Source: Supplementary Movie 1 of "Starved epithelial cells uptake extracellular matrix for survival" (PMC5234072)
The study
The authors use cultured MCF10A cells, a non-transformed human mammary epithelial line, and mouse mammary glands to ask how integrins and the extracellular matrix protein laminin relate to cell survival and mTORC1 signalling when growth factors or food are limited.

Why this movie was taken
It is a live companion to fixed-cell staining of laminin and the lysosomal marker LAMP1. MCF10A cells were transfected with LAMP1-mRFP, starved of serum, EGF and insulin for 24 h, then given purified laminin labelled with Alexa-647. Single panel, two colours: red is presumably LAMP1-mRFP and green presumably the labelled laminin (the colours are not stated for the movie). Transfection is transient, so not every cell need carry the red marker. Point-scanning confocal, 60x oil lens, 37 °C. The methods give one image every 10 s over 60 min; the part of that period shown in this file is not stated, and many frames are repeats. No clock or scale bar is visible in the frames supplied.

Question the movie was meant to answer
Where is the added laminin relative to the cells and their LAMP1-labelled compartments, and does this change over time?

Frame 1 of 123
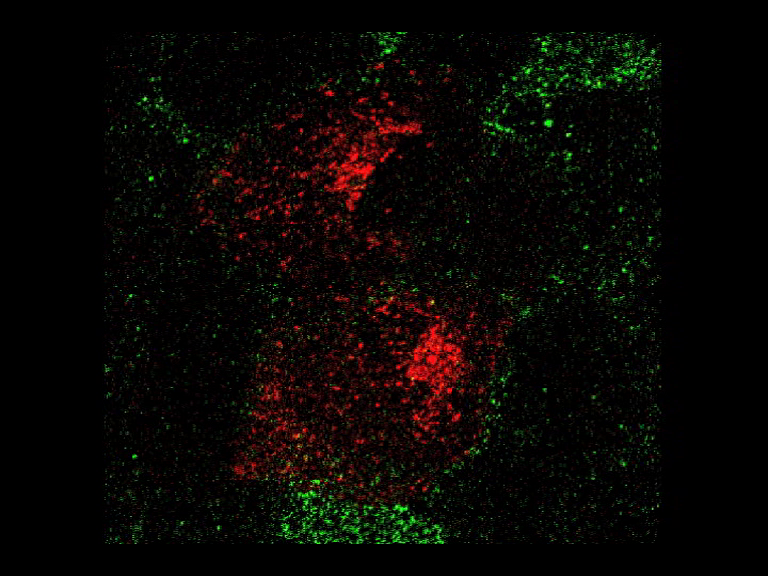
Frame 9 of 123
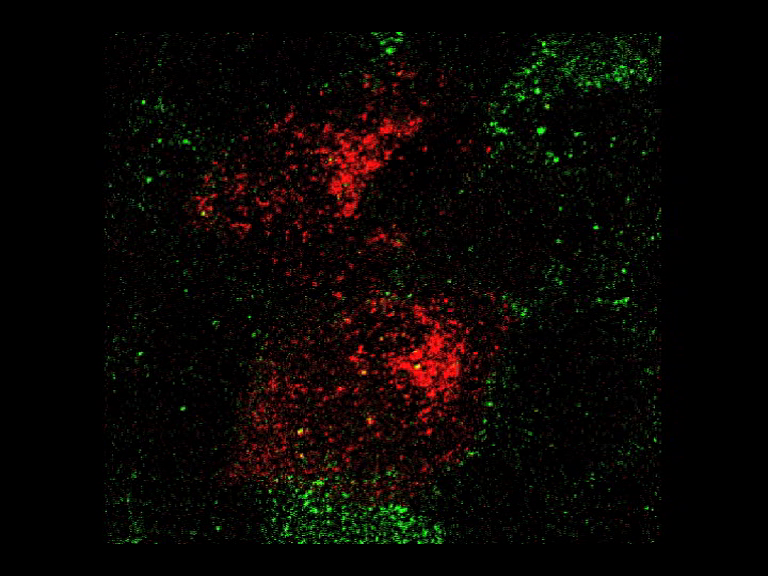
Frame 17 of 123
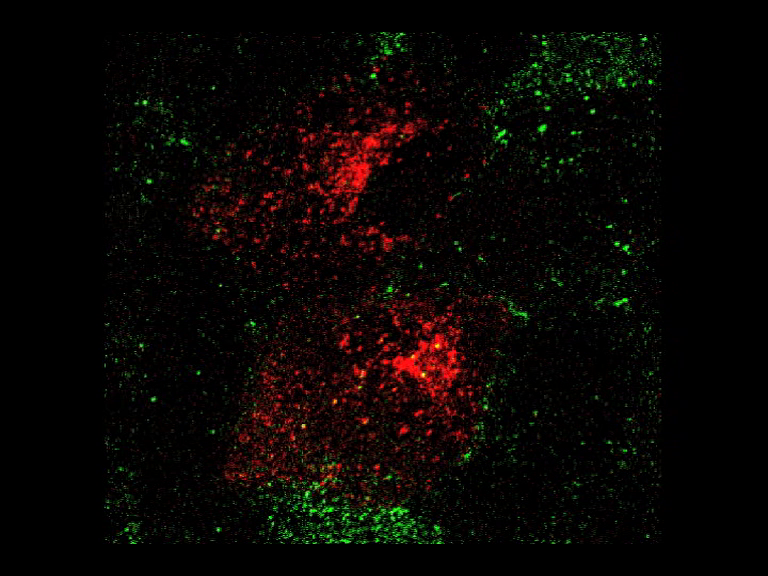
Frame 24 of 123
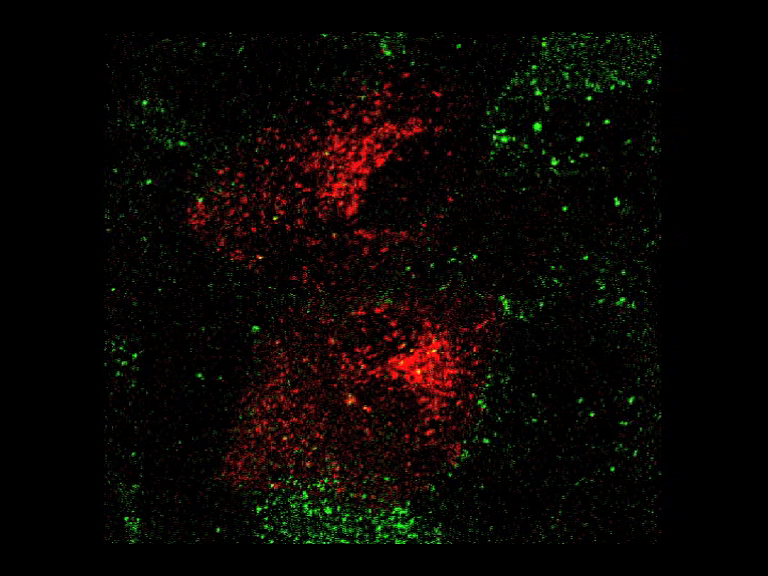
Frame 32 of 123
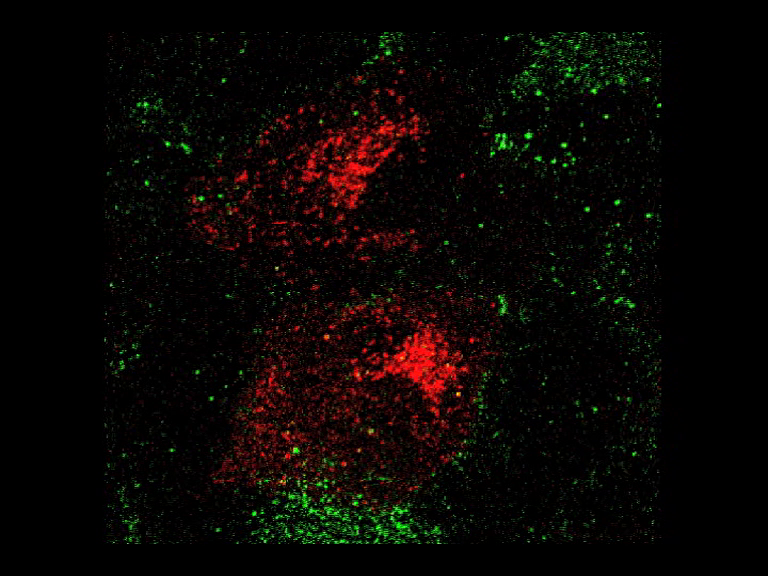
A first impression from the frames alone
One laminin patch coarsens into separate spots and dims while the other stays bright. Seen: the patch beyond the upper cell begins as a fine-grained carpet, is broken up by about frame 62 and is mainly scattered spots by frames 107–122. The basal patch persists as a dense sheet. Inference: uniform bleaching cannot explain the difference. Integrin-driven clustering on an unmarked cell surface followed by endocytosis could, as could laminin polymerisation, release or local tilt of the focal plane. If cellular, most laminin handling here occurs outside the two marked cells.

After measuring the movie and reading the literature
One laminin patch fades; another changes unevenly
In the single film available, one of two patches of glowing laminin loses about 40% of its light without its spots becoming larger or more numerous, while the second keeps its average light and becomes clumpier without moving, for reasons the film cannot show.

First, what is missing: there is one field, two edge-cropped patches, and no z-stack, membrane label, surface quench or cell-free movie. The cause of any change in laminin signal is therefore untested.

Laminin added to starved mammary cells does not change alike in the two patches. The upper-right one loses 41% of its green signal over 17 distinct pictures, in 40 of 40 box placements. The basal one keeps its mean, but only as a balance: its left half brightens and its right half dims, each in 40 of 40 placements. Whole-field signal rises, so uniform bleaching is excluded.

The first reader's 'coarsening' is not found where it was reported. If the carpet had gathered into spots, the spots should grow. Their number, flux and correlation width do not rise. Relative contrast does, but subtracting a constant from early pictures gives the same contrast. The plain reading is loss of a diffuse layer that leaves sparse spots visible. The basal patch instead coarsens: its correlation width grows 1.96 to 2.37 px, and the growth survives allowance for brightness and added noise. It is mainly in the left half.

My first draft said the basal patch slid with the moving cell. Tracking refutes this: its texture shifts 2 px or less per axis while the marked cell moves 28 px. The laminin there behaves as if fixed in place. Marked-cell signal in low-green pixels rises on the left and falls on the right, as laminin brightens and dims. That is one association, with some colour crosstalk possible.

My best guess for the upper patch is that a neighbouring unmarked cell changed shape or height, or the plane shifted locally, so a thin surface left the image. A cluster below it travels about 34 px, and the two marked cells drift in opposite directions of brightness. Against this, no edge is seen crossing the patch and spot width is steady. Endocytosis is plausible because the paper shows uptake and its block by a dynamin inhibitor, but this patch offers no sign that separates inside from outside.

The source passages and figures examined do not report these changes; Fig. 5 and supplementary pages 7-9 were not opened. Laminin surface assembly and arc-to-cluster change are known. What is left is a modest, single-field description.

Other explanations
1. Endocytosis by an unmarked cell (about 20%). For: in fixed and biochemical assays the paper shows laminin uptake and its block by a dynamin inhibitor; green below the patch rises 205k to 255k. Against: spot number, flux and size do not rise in the patch. Patch plus surround starts at 429k, drops to 361k by the third picture and ends at 379k, so conservation is not established. No marker or quench.

2. Release from glass or proteolysis (about 10%). Not tested; rising whole-field signal neither supports nor excludes local release.

3. Integrin clustering or polymerisation into spots in the upper patch (about 5%). Against: no rise in spot flux or correlation width; width rises in only 10 of 40 jittered boxes. It remains possible for the basal patch, which does coarsen, as do deposition and change in plane.

4. Display or edge processing as main cause (about 10%). For: both patches touch the image border and show horizontal dash texture; the file is compressed. Against: the loss is largest at y66-83, inside the border, and the two patches differ.

5. Uniform bleaching: rejected. Field drift: green registration under 4 px except one likely misfit at frame 99.

6. Red-green crosstalk for the basal halves: bright green pixels carry red at about 0.27 of green even away from marked cells, so red inside the patch is contaminated. The low-green-pixel measure avoids most but not all of this.

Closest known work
Nearest opened: PMC5234072 (source). Same movie; reports ITGB4-dependent, dynamin-sensitive laminin uptake. Left as new: only the unreported description of two patches changing differently, in one field.

PMC12798988 (opened by passages): laminin-332 in corneal epithelial cells goes from broad arcs to tight clusters on LaNt alpha31 overexpression. Same: diffuse versus clustered laminin in beta4-integrin-bearing cells. Differs: endogenous laminin-332, genetic cause, hours.

PMC11260871 (opened by passages): review of laminin assembly on receptor-bearing surfaces. Gives a general mechanism for sheets; no competing patches in the passages read.

PMC5082936 (opened by passages): laminin-induced AQP4 clusters and dynamin-dependent turnover in astrocytes. The protein followed is AQP4, not laminin.

PMC9719645 (abstract only): injected laminin in brain. Differs: in vivo.

Remembered, not found in searches, leads only: Colognato 1999; Leonoudakis 2014.

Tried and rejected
- Basal patch sliding with the marked cell (claimed in my first draft): refuted; texture moves 2 px or less per axis while the cell moves 28 px.
- Upper coarsening by spot count, spot flux, 99th percentile and correlation width: none rises; the same width measure rises in the basal patch.
- Contrast (CV) alone as proof of coarsening: rejected, reproduced by subtracting a pedestal.
- Basal coarsening as a brightness or noise effect: not supported by scaling with added dark noise or by partial correlation.
- Box placement: 40 jittered boxes per region.
- Uniform bleaching: rejected.
- A cell edge sweeping over the upper patch: not seen.
- Tracking the upper texture: steps erratic, cumulative (7,-8) px, median correlation 0.61; not relied on.
- 'Most laminin handling occurs outside the marked cells': not testable without outlines or inside/outside label.
- Rates: not given, because the real interval between distinct pictures is unknown.

